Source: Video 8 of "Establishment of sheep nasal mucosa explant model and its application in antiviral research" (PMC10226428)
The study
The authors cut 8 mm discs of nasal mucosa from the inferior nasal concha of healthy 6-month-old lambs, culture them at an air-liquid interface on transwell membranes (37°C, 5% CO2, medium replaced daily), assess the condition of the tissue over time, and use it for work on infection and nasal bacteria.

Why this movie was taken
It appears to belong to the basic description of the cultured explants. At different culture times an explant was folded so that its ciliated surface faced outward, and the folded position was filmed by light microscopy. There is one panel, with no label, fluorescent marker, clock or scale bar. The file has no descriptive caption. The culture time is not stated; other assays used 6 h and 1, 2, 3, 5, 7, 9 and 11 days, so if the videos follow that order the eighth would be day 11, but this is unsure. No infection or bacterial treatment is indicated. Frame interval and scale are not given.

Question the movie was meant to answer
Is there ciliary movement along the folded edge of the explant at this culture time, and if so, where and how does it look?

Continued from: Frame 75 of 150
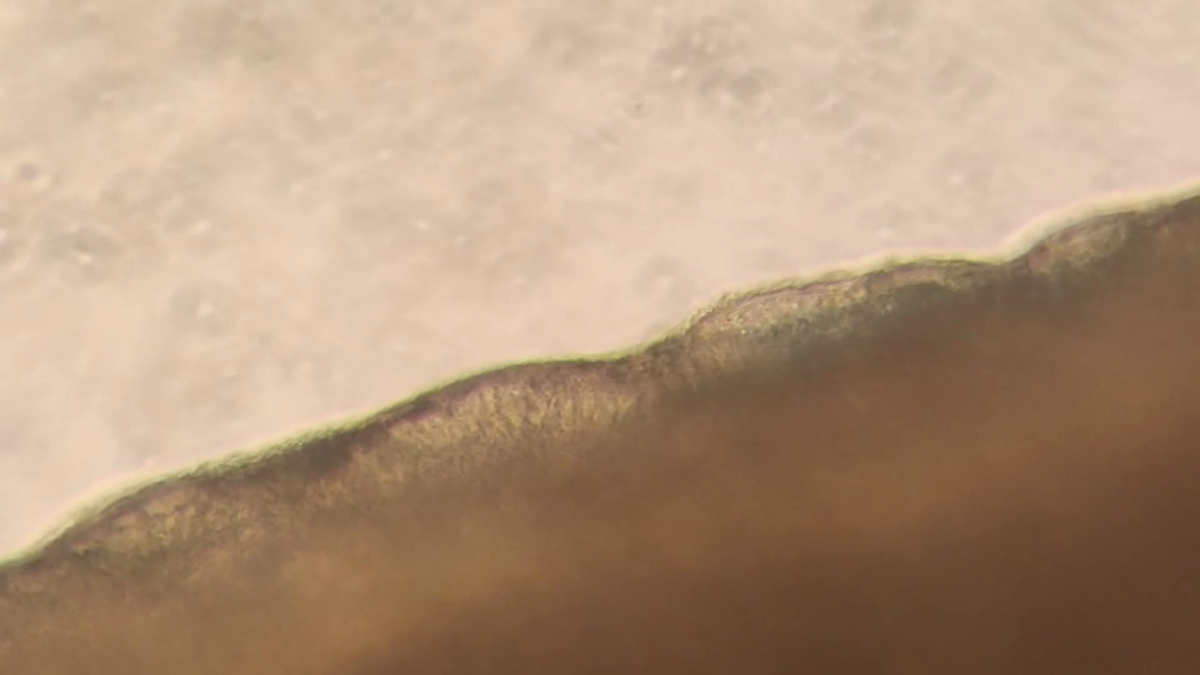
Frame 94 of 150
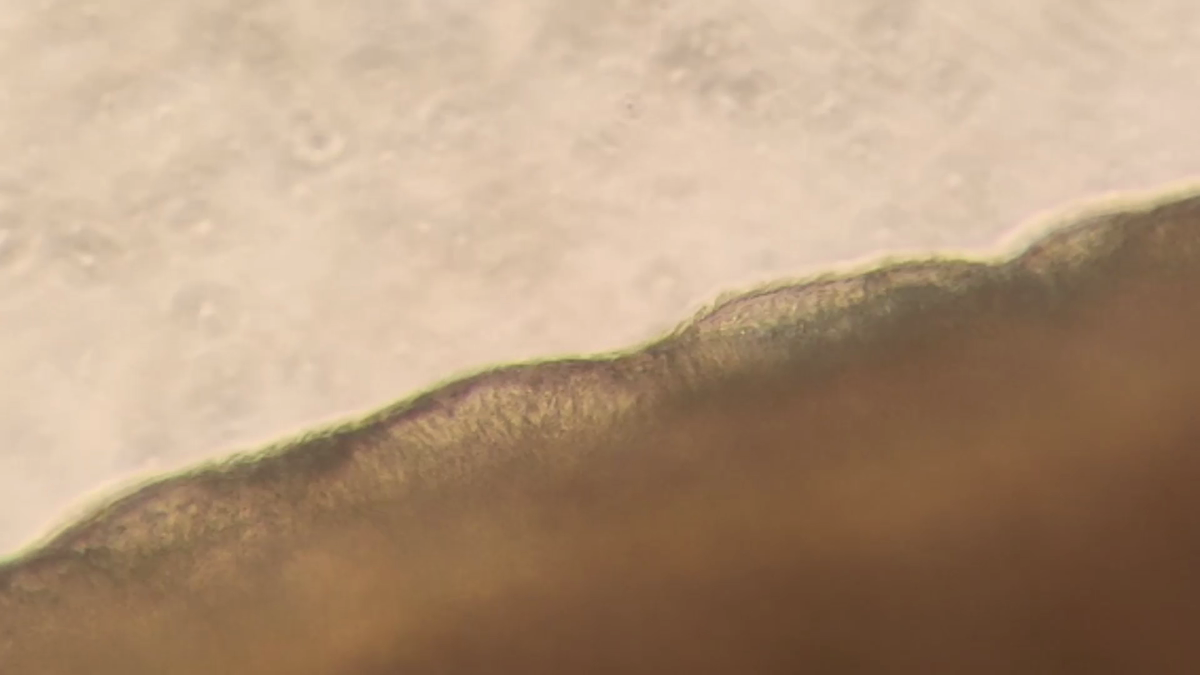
The fluid beside the explant is still flowing, and it now moves at clearly different speeds at different distances. The round, rimmed body, probably a shed cell or mucus globule, travels toward the higher end of the edge, slower over its first steps and then at a nearly even pace. Its path climbs less steeply than the tissue, so it comes somewhat nearer the epithelium. Its rim and centre change as it goes, as expected if it turns or passes through focus. Meanwhile two smaller specks nearer the cells, one along the lower slope and flank of the middle bulge and a later one past the notch, go the same way at roughly one and a half times its pace. Flow driven by cilia should be fastest near their tips, whereas residual flow would slow toward the tissue, although differing depths could affect the comparison.

The distant dark speck goes nowhere, so it is probably held.

On the lower slope, tufts merge into a smoother band midway, then reappear as slanted streaks. The second bulge keeps its hairy shoulder, so both patches probably still beat.

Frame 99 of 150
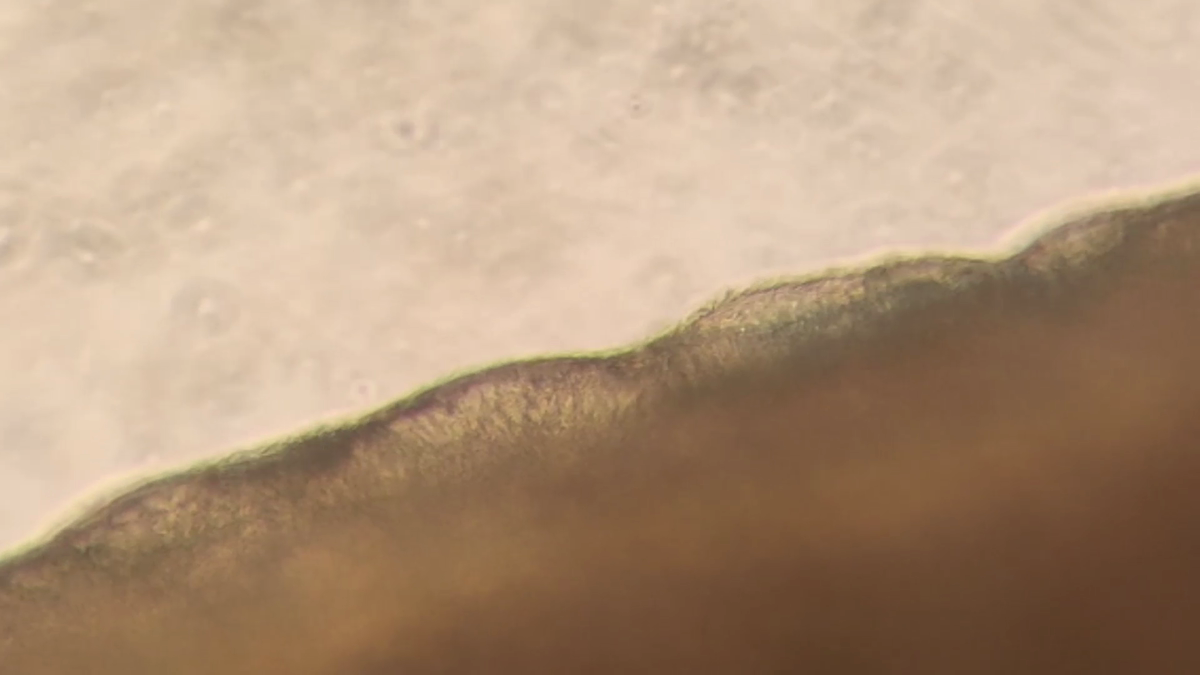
Fluid beside the cilia is moving faster than fluid farther out, and one small body now shows it over several steps. Starting low on the lower slope, just above the fringe, a tiny speck travels up toward the middle bulge at an even pace, faint at first and then with a clear rim by the end, keeping close to the epithelium all the way. The round body, much farther out and probably a shed cell or mucus globule, goes the same way more slowly. It advances in every part of the interval but one, where it barely moves; a truly pulsing current is possible, but the near speck shows no matching pause, so the hitch more likely reflects the changing look of its centre, which goes from pale to dark as it rolls or drifts through focus. The distant dark speck only wobbles, which fits its being held.

On the lower slope, tufts soften, stand out again, then settle into a lower, finely streaked band, while the second bulge keeps its hairy shoulder. The near speck therefore passes directly over a patch whose cilia are visibly at work, and their beating is the best explanation for its speed.

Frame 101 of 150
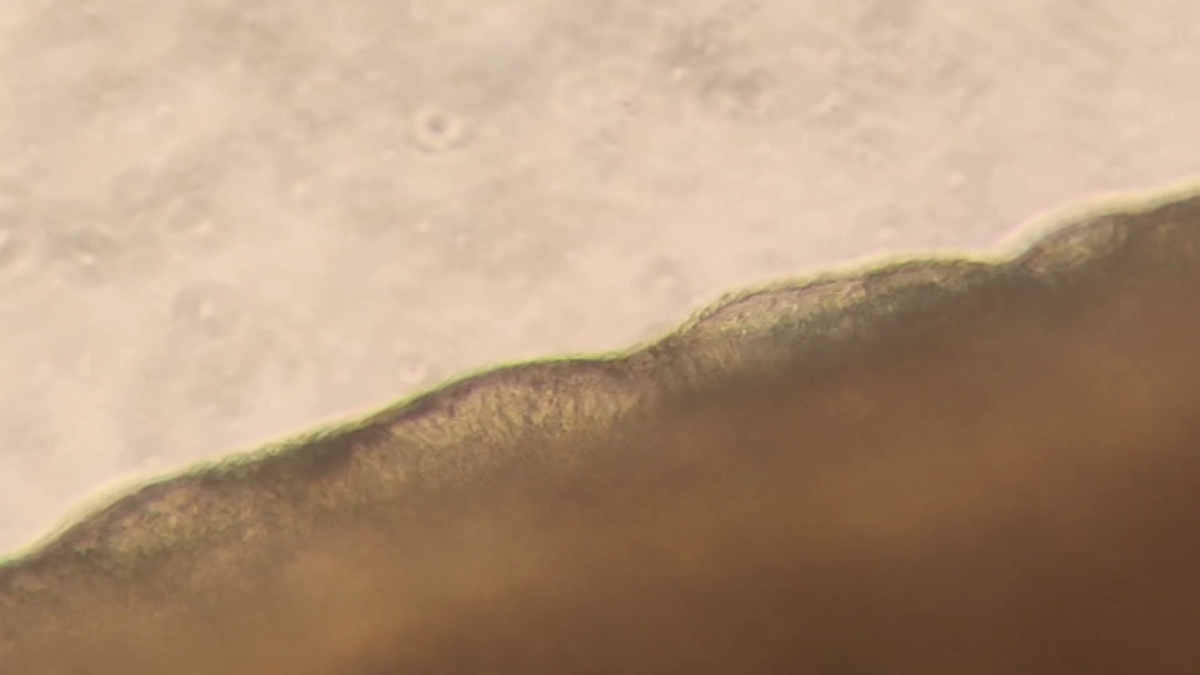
The cilia remain the likelier pump, because fluid close to the epithelium keeps outrunning fluid farther out. The tiny rimmed speck takes two more steps along the slope of the middle bulge toward the higher end of the edge, closely parallel to the surface. Over the same frames the round body, much farther out, goes the same way by only about three-fifths of that distance per step, now evenly. Flow driven by beating cilia should be fastest just beyond their tips, whereas residual flow past a passive wall would be slowest there. Tracers beside beating human nasal cells behave in this way, with the fastest ones nearest the ciliated edge [PMC5510807]. Unknown depths still limit the comparison.

The distant dark speck slips slightly back and fades against neighbours that stay put; it is probably loosely held and rocking, or changing focus.

On the lower slope, the finely streaked band becomes lumpier, and the second bulge's hairy shoulder settles into short streaks, consistent with continued beating.

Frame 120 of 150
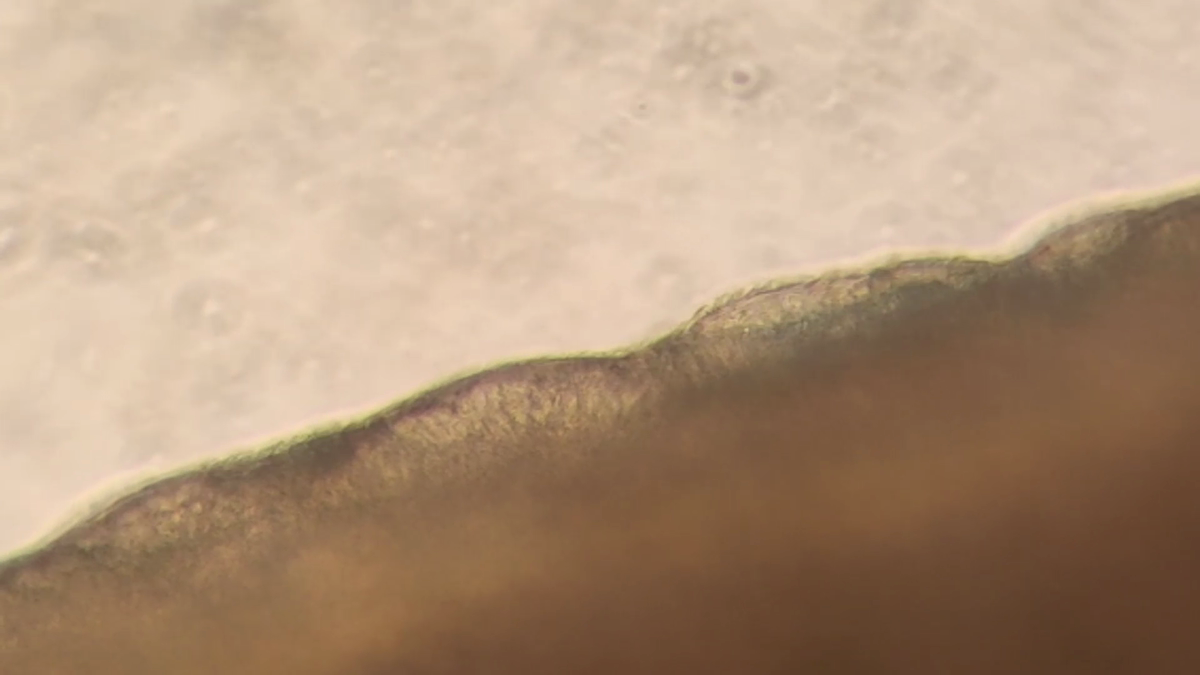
Cilia-driven flow past the epithelium is now better supported, because the speed difference between near and far fluid holds over a longer path. The near speck climbs the slope of the middle bulge, crosses its crest, follows the contour past the notch to the second bulge's shoulder, and is then lost. The round body, much farther out, keeps a nearly even pace the whole time, at about two-thirds of the near speck's speed. Another small speck enters off the low end and also outpaces it. A residual current would normally slow toward the wall, although unknown depths still limit this comparison.

The near speck moves fastest approaching and crossing the smooth middle crest, then slows past the notch. Cilia on the crest may be beating unresolved, but fluid pushed along the slope would also speed up over a projecting bulge and slow in the hollow behind it, so the speck does not settle whether the crest is active.

The round body passes the distant dark speck without disturbing its place, so that speck is probably held or lies at another depth. The lower slope and second bulge again show slanted streaks, consistent with continued beating.

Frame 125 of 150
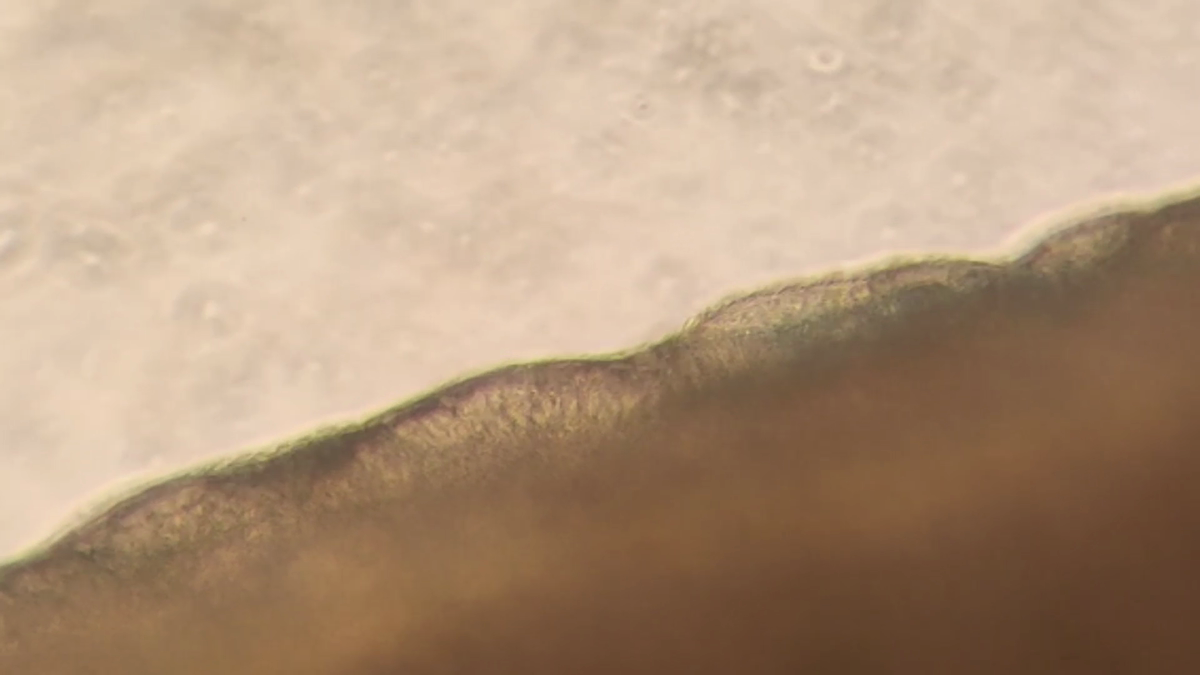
The cilia probably keep driving fluid past the epithelium, and the current shows no sign of running down. The round body, probably a shed cell or mucus globule, takes five similar steps toward the higher end of the edge, nearly parallel to the tissue. Residual flow from handling should decay, so this steady pace late in the clip favours continued pumping, although the interval is short. Its centre returns from dark to pale, as expected if it rolls or passes through focus. A blurred, ring-like body ahead of it, somewhat nearer the tissue, goes the same way about a fifth faster, in line with speed falling away from the cells, though its blur shows that it lies at another depth.

On the lower slope, tufts flatten into a smoother band, then reappear as slanted streaks over steady cell bodies. The rim at the lowest part of the edge also varies in thickness, but much of this looks like focus changing along the edge and does not show beating there. The second bulge keeps short slanted streaks.

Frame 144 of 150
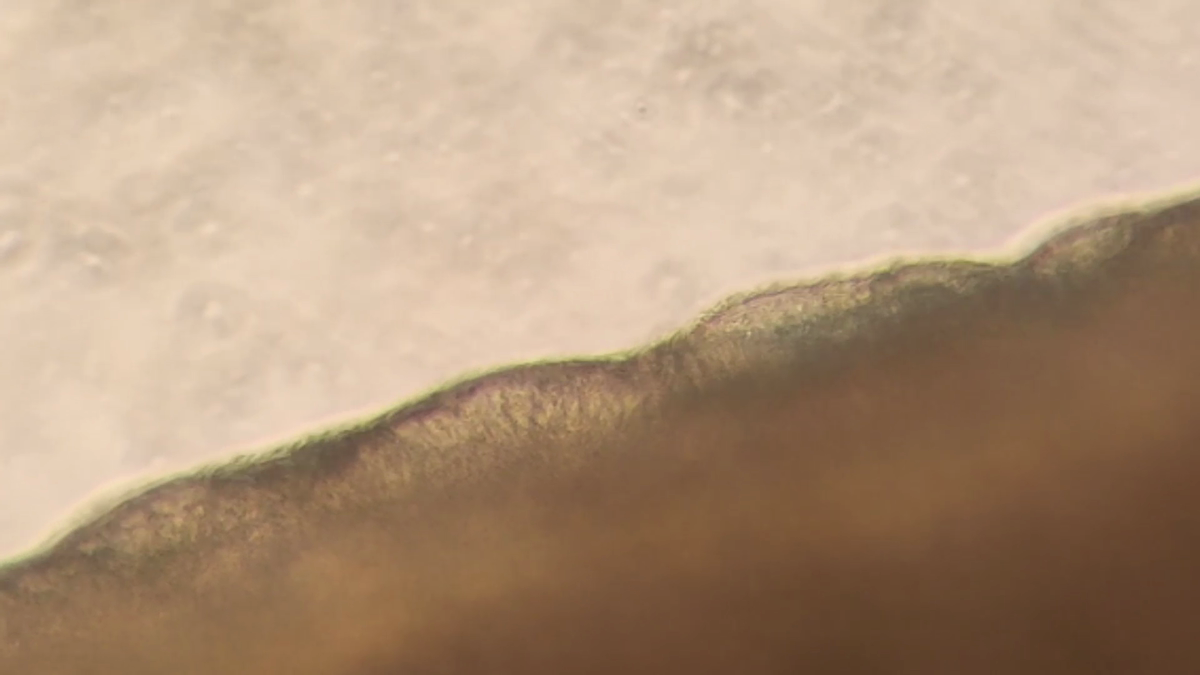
The cilia probably still drive the current late in the clip, as a fresh particle joins the same course. The round body, probably a shed cell or mucus globule, moves toward the higher end of the edge and leaves the field well before the interval ends, with no sign of slowing. Early on, a tiny dark speck out beyond the lower slope takes several steps in that direction, slightly longer than the round body's, and is then lost. It lies about as far from the tissue as the round body does, so place along the edge or depth must also affect speed; it adds to the shared heading rather than to the near-far comparison. The distant dark speck stays put, so it is probably held or lies outside the moving fluid.

On the lower slope, slanted tufts smooth into a band and then reappear. The second bulge's shoulder raises a jagged fringe over steady cell bodies. Both patches therefore probably still beat. The fringe there is rearranged by the very next frame, so a stroke takes no more than about a frame or two, too fast for frequency or wave coordination to be read.

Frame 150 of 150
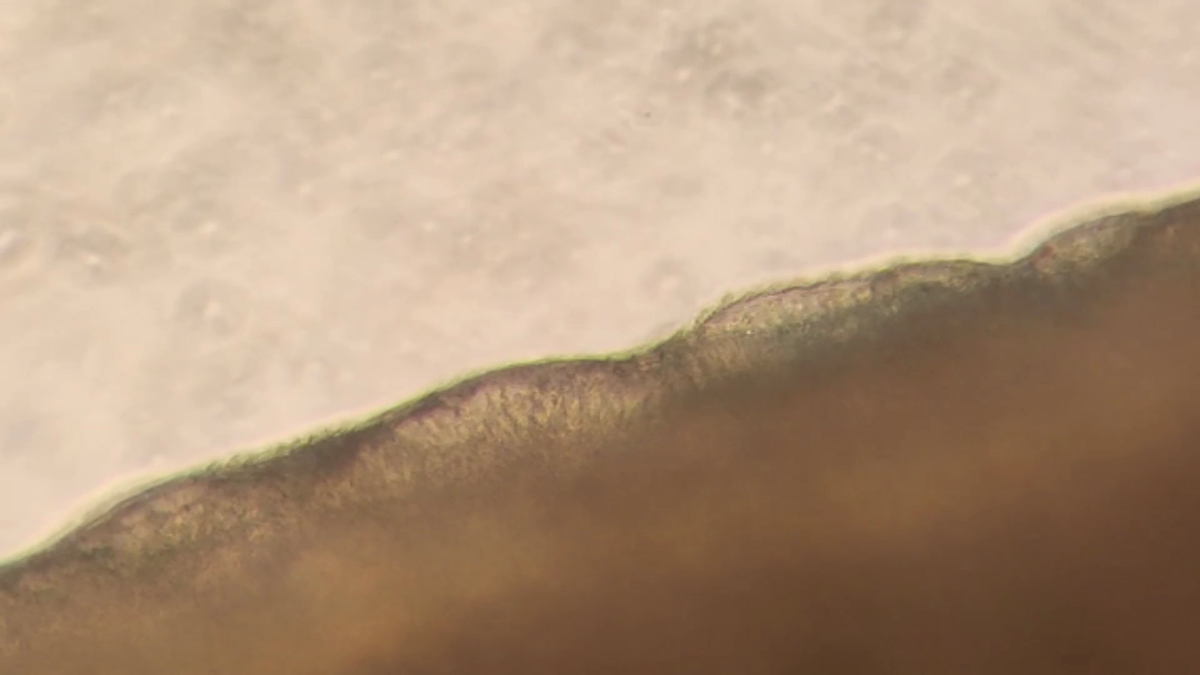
The multiciliated cells are very probably still beating as the clip ends. On the lower slope, slanted tufts flatten into a finely streaked, smoother band midway, then stand out again in the current frame. The second bulge's shoulder ends with a hairy, tufted fringe, above cell bodies that hold their texture. The fringe on both patches flickers as strongly as at the start. The lowest rim again swings between a thick, pale band and a thinner, streaked one, but focus changes could do this, so it is not evidence of cilia there.

No particle gives a usable track here, so flow is not retested. The distant dark speck creeps only slightly, as a loosely held particle might.

Taken together, repeated fringe changes, many particles carried one way and none the other, and speeds that fall with distance from the surface support live ciliary pumping with a common direction, over an unbroken epithelium. That implies the cultured cells still supply ATP to dynein. Beat frequency, wave pattern and mucus clearance remain unmeasured, and the uncertain culture day limits what this says about long-term survival.

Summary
The nasal epithelium carries multiciliated cells whose cilia, powered by dynein and ATP, normally sweep fluid and mucus along the airway. Throughout the clip (frames 1–150), the epithelium covers the fold without a visible break. From the first frames to the last, the apical fringe on the lower slope and on the near shoulder of the second bulge changes between slanted tufts and a smoother band, rearranging by the very next frame, while the columnar cell bodies keep their texture. The whole explant shifts slightly, mostly early, but that would not rearrange the fringe alone.

Fluid beyond the cells moves toward the higher end of the edge from the start. A tumbling clump travels that way from about frame 3 and leaves by frame 35; small specks run close along the surface in frames 8–27, 32–53, 75–95 and 94–115; a cluster of rounded bodies is swept off the last bulge in frames 44–48; a round body, possibly a shed cell, crosses between frames 73 and 138. All 31 particles that could be followed share this heading, and those nearest the epithelium go about 1.7 times as fast as those farthest out. Beating cilia are the likeliest pump.

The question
Largely answered. Ciliary movement is very probably present, most clearly on the lower slope and the near shoulder of the second bulge. It appears as a fine, slanted fringe that rearranges from frame to frame over steady cell bodies, equally strongly at the start and end. One-way particle transport along the edge supports it. Flicker is much weaker on the smooth middle crest, and at the lowest rim it cannot be told from focus changes, so activity there is undecided. Individual strokes, beat frequency and travelling waves cannot be read: a stroke takes no more than about a frame or two, and the frame interval is not given. The culture day is uncertain. Video 9 of the series shows an edge with closely similar contours, possibly the same site refilmed, so file number may be a poor guide to day, and this movie cannot establish how long activity lasts.

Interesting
1. Fluid moves faster near the epithelium than farther out, which points to a pump at the cell surface rather than residual current. Confidence is moderate to high: the trend holds across 31 particles and does not fade with time, but their depths are unknown. It matches beads tracked beside human nasal cells, where the fastest lie nearest the ciliated edge [PMC5510807]. Track beads at known depths, before and after a dynein inhibitor such as ciliobrevin.

2. The smooth middle crest may be a quiet stretch that its neighbours clear. A near speck moved fastest there (frames 104–109), yet the crest outline flickers three to four times less than the active patches. Confidence is low either way: cilia may be unresolved, and flow over a projecting bulge can speed up without local pumping. High-speed imaging through focus, then acetylated-tubulin staining of the same site, would test it.

3. Particles share one heading, and the tufts lean the same way, so the cultured cells may retain common ciliary polarity. Confidence is high for the shared flow but low to moderate for polarity, because a lean in still frames does not give stroke direction. Mark the explant's original orientation, map bead flow over several explants, and compare it with basal-foot alignment by electron microscopy.

